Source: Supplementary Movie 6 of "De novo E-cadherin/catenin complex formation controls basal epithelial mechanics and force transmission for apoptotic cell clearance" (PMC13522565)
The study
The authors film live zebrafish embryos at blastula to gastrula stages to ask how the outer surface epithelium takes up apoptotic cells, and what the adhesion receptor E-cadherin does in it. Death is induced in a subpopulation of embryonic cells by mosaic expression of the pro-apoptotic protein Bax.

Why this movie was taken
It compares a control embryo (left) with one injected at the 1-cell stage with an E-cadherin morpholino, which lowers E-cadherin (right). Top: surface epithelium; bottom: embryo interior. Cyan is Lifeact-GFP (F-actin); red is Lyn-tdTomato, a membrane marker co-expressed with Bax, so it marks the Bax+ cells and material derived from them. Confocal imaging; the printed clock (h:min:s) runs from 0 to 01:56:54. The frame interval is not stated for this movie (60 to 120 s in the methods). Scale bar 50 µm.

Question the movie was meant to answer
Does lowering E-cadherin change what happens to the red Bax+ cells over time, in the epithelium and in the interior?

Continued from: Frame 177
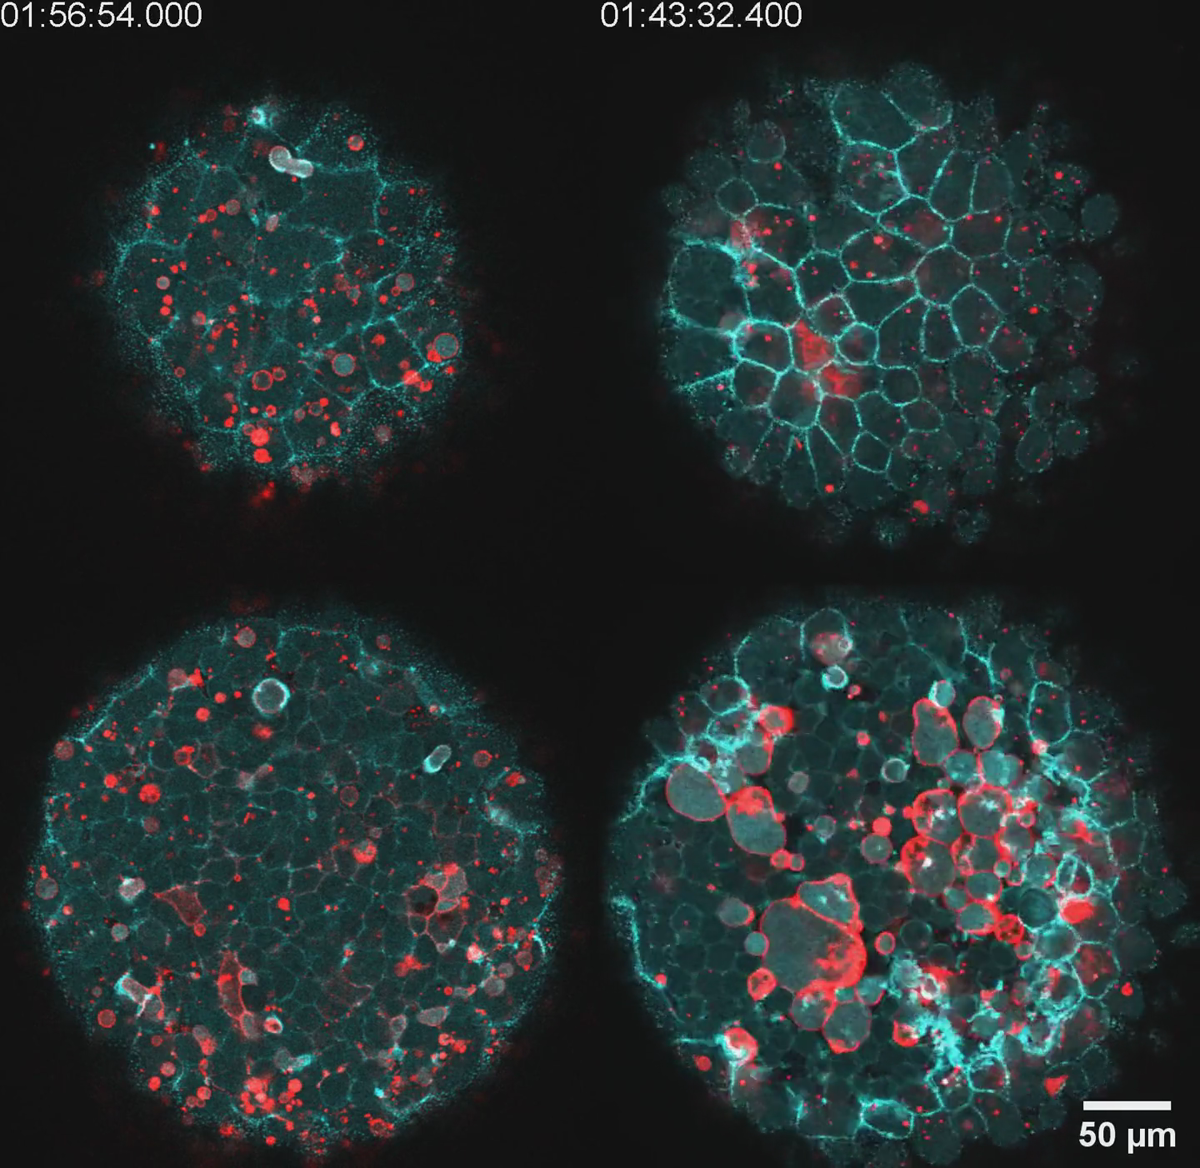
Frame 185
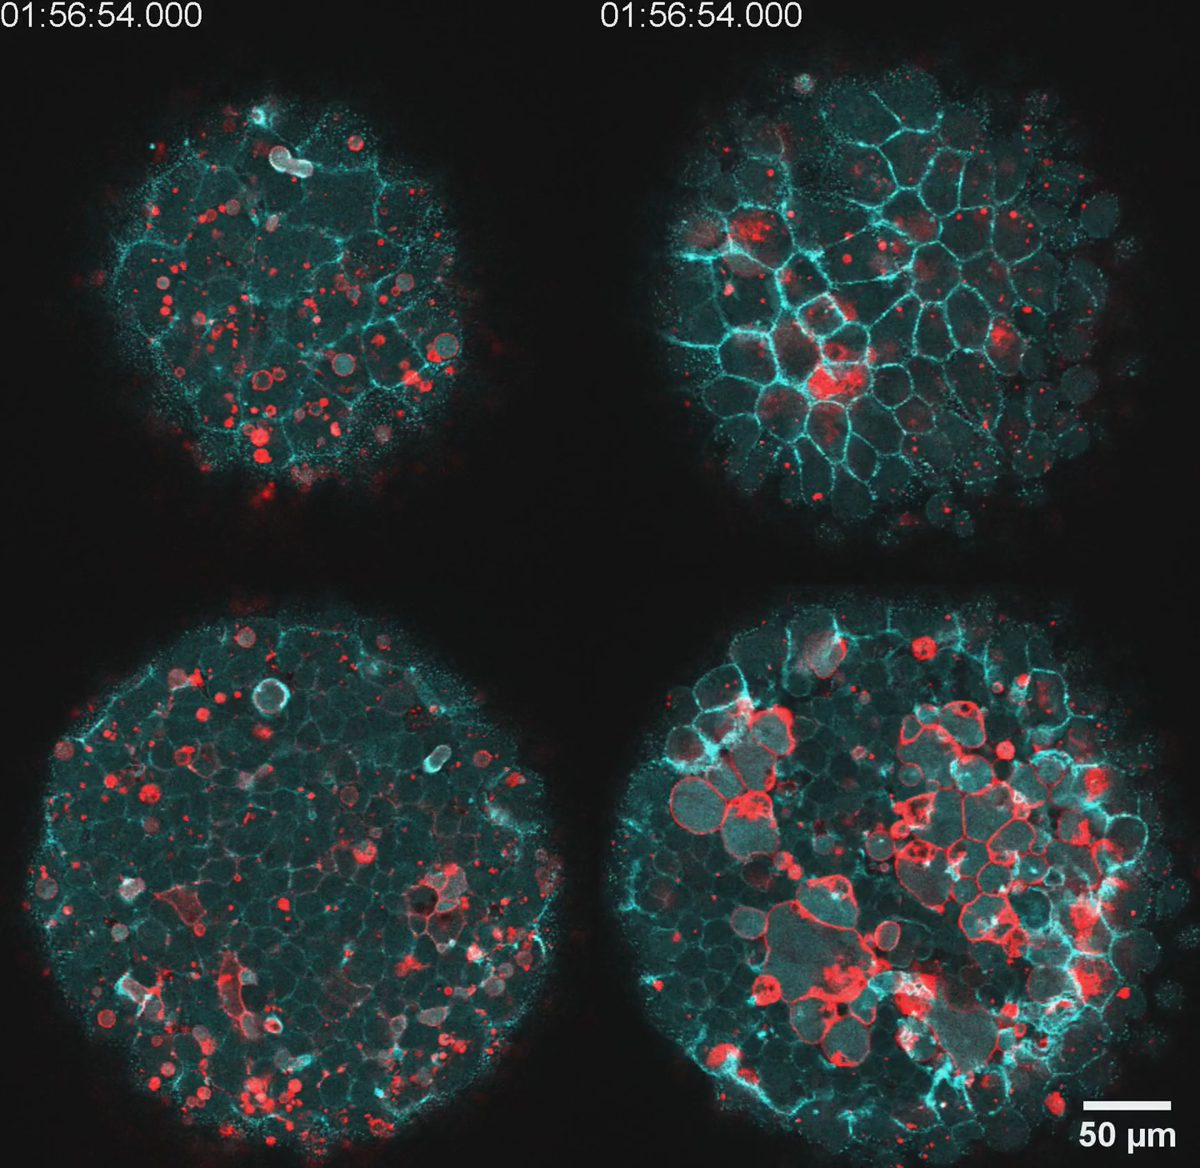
With E-cadherin lowered, the large Lyn+ cells pack together rather than being cleared. In the main cluster, rounded cells flatten into polygons with straight Lyn+ borders over about 13 minutes, and the largest body, now about 60 µm across, becomes angular as its granular cap condenses. These membranes look intact and cohesive, so calling all of these cells dying was too strong. Some may be arrested or only weakly affected by Bax, held together by crowding or residual adhesion.

From about 1:52 a large, weakly rimmed Lyn+ cell spreads into the spot where the F-actin network lay, and the network recedes. That weakens my reading that peripheral cells had ingested the mass there; movement through the plane is likelier.

Peripheral cells load up late: in the deeper plane the Lyn+ share 20 to 40 µm from the edge rises by more than half, close to the control's final level, and diffuse surface signal becomes granular in several cells. Uptake therefore probably continues. At matched end times the knockdown surface holds a similar number of small particles as the control but only about 60% as many larger bodies, and the Lyn+ share of its deepest region is about 24%, against 8%. This fits slower or size-limited clearance, but unequal starting death and altered tissue packing remain alternatives.

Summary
Before professional phagocytes exist, the zebrafish surface epithelium clears dying deep cells; earlier work shows that it uses actin-driven phagocytic cups. In the control, surface cells kept continuous F-actin junctions while discrete Lyn+ bodies rose at least fourfold, many ring-shaped as expected of held cargo. Late arrivals were 10 to 15 µm wide, as large as whole deep cells. Breakdown was slow: one large ring stayed whole in its surface cell for the entire movie. Interior Lyn+ area peaked at about 1:08 and then fell; its deepest region lost nearly half its Lyn+ share (about 14% to 8%) while the rim gained.

With E-cadherin lowered, surface cells began domed and loosely joined, above large Lyn+, F-actin-rich clumps. These reshaped strongly for about 13 minutes, then smoothed by 0:58. Small debris thinned, but large Lyn+ cells persisted and packed into polygonal clusters by 1:57, and the deepest region did not empty (about 20% to 24%). Surface and peripheral cells still gained Lyn+ material, mostly as small particles, with late patches inside several cells, so uptake was probably slowed or size-limited rather than abolished. Meanwhile, surface junctions straightened and connected. No engulfment was followed through cup closure in either embryo.

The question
Partly. The Bax+ material has different fates in the two embryos. The control accumulates large and small bodies in its epithelium and thins its central material (left panels, 0:00, 1:18 and 1:57). The knockdown gains small surface particles but fewer large ones, and retains large interior clusters (right panels, 0:13, 0:58 and 1:57). This fits impaired epithelial clearance when E-cadherin is low.

The movie does not establish the cause. It shows one embryo per condition, Lyn+ material already differed at time zero, focal planes shifted, and some large Lyn+ cells may not be dying. Loss of E-cadherin is also known to detach the surface layer from the deep cells [PMC3008747], which could keep cargo out of reach. Reduced uptake, altered packing and unequal Bax dose could each contribute.

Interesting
1. Large Lyn+ cells in the knockdown far exceed their Lyn-negative neighbours (the largest body spans about 50 µm at 0:58 and 60 µm at 1:57, against about 13 µm) and often carry a granular Lyn-rich cap. They may have stopped dividing, fused or swollen. The size difference is clear; its cause is uncertain. Nuclear and caspase reporters with lineage tracking would separate these, and Bax-free Lyn controls would test whether Bax is needed.

2. Knockdown surface cells change from domes to polygons with connected F-actin junctions, and their late cargo gain coincides with this. Residual E-cadherin, another cadherin or rising tension could explain the change. I am fairly confident of it, less so of its cause, since focus shifts and developmental delay could contribute. E-cadherin staining, laser ablation of junctions and stage-matched embryos would test it.

3. Long F-actin strands that also carry Lyn run from Lyn+ bodies to the inner face of peripheral cells in both embryos (control from about 0:35 to 0:45, knockdown from about 1:05 to 1:34). In the knockdown the strand vanished and its Lyn+ body stayed deep, so no cargo was delivered. They could be tethers drawn from Bax+ cells or epithelial arms coated in their membrane. Confidence is low because their bases were untraced. Epithelium-specific Lifeact and fast volumetric imaging would show their origin.

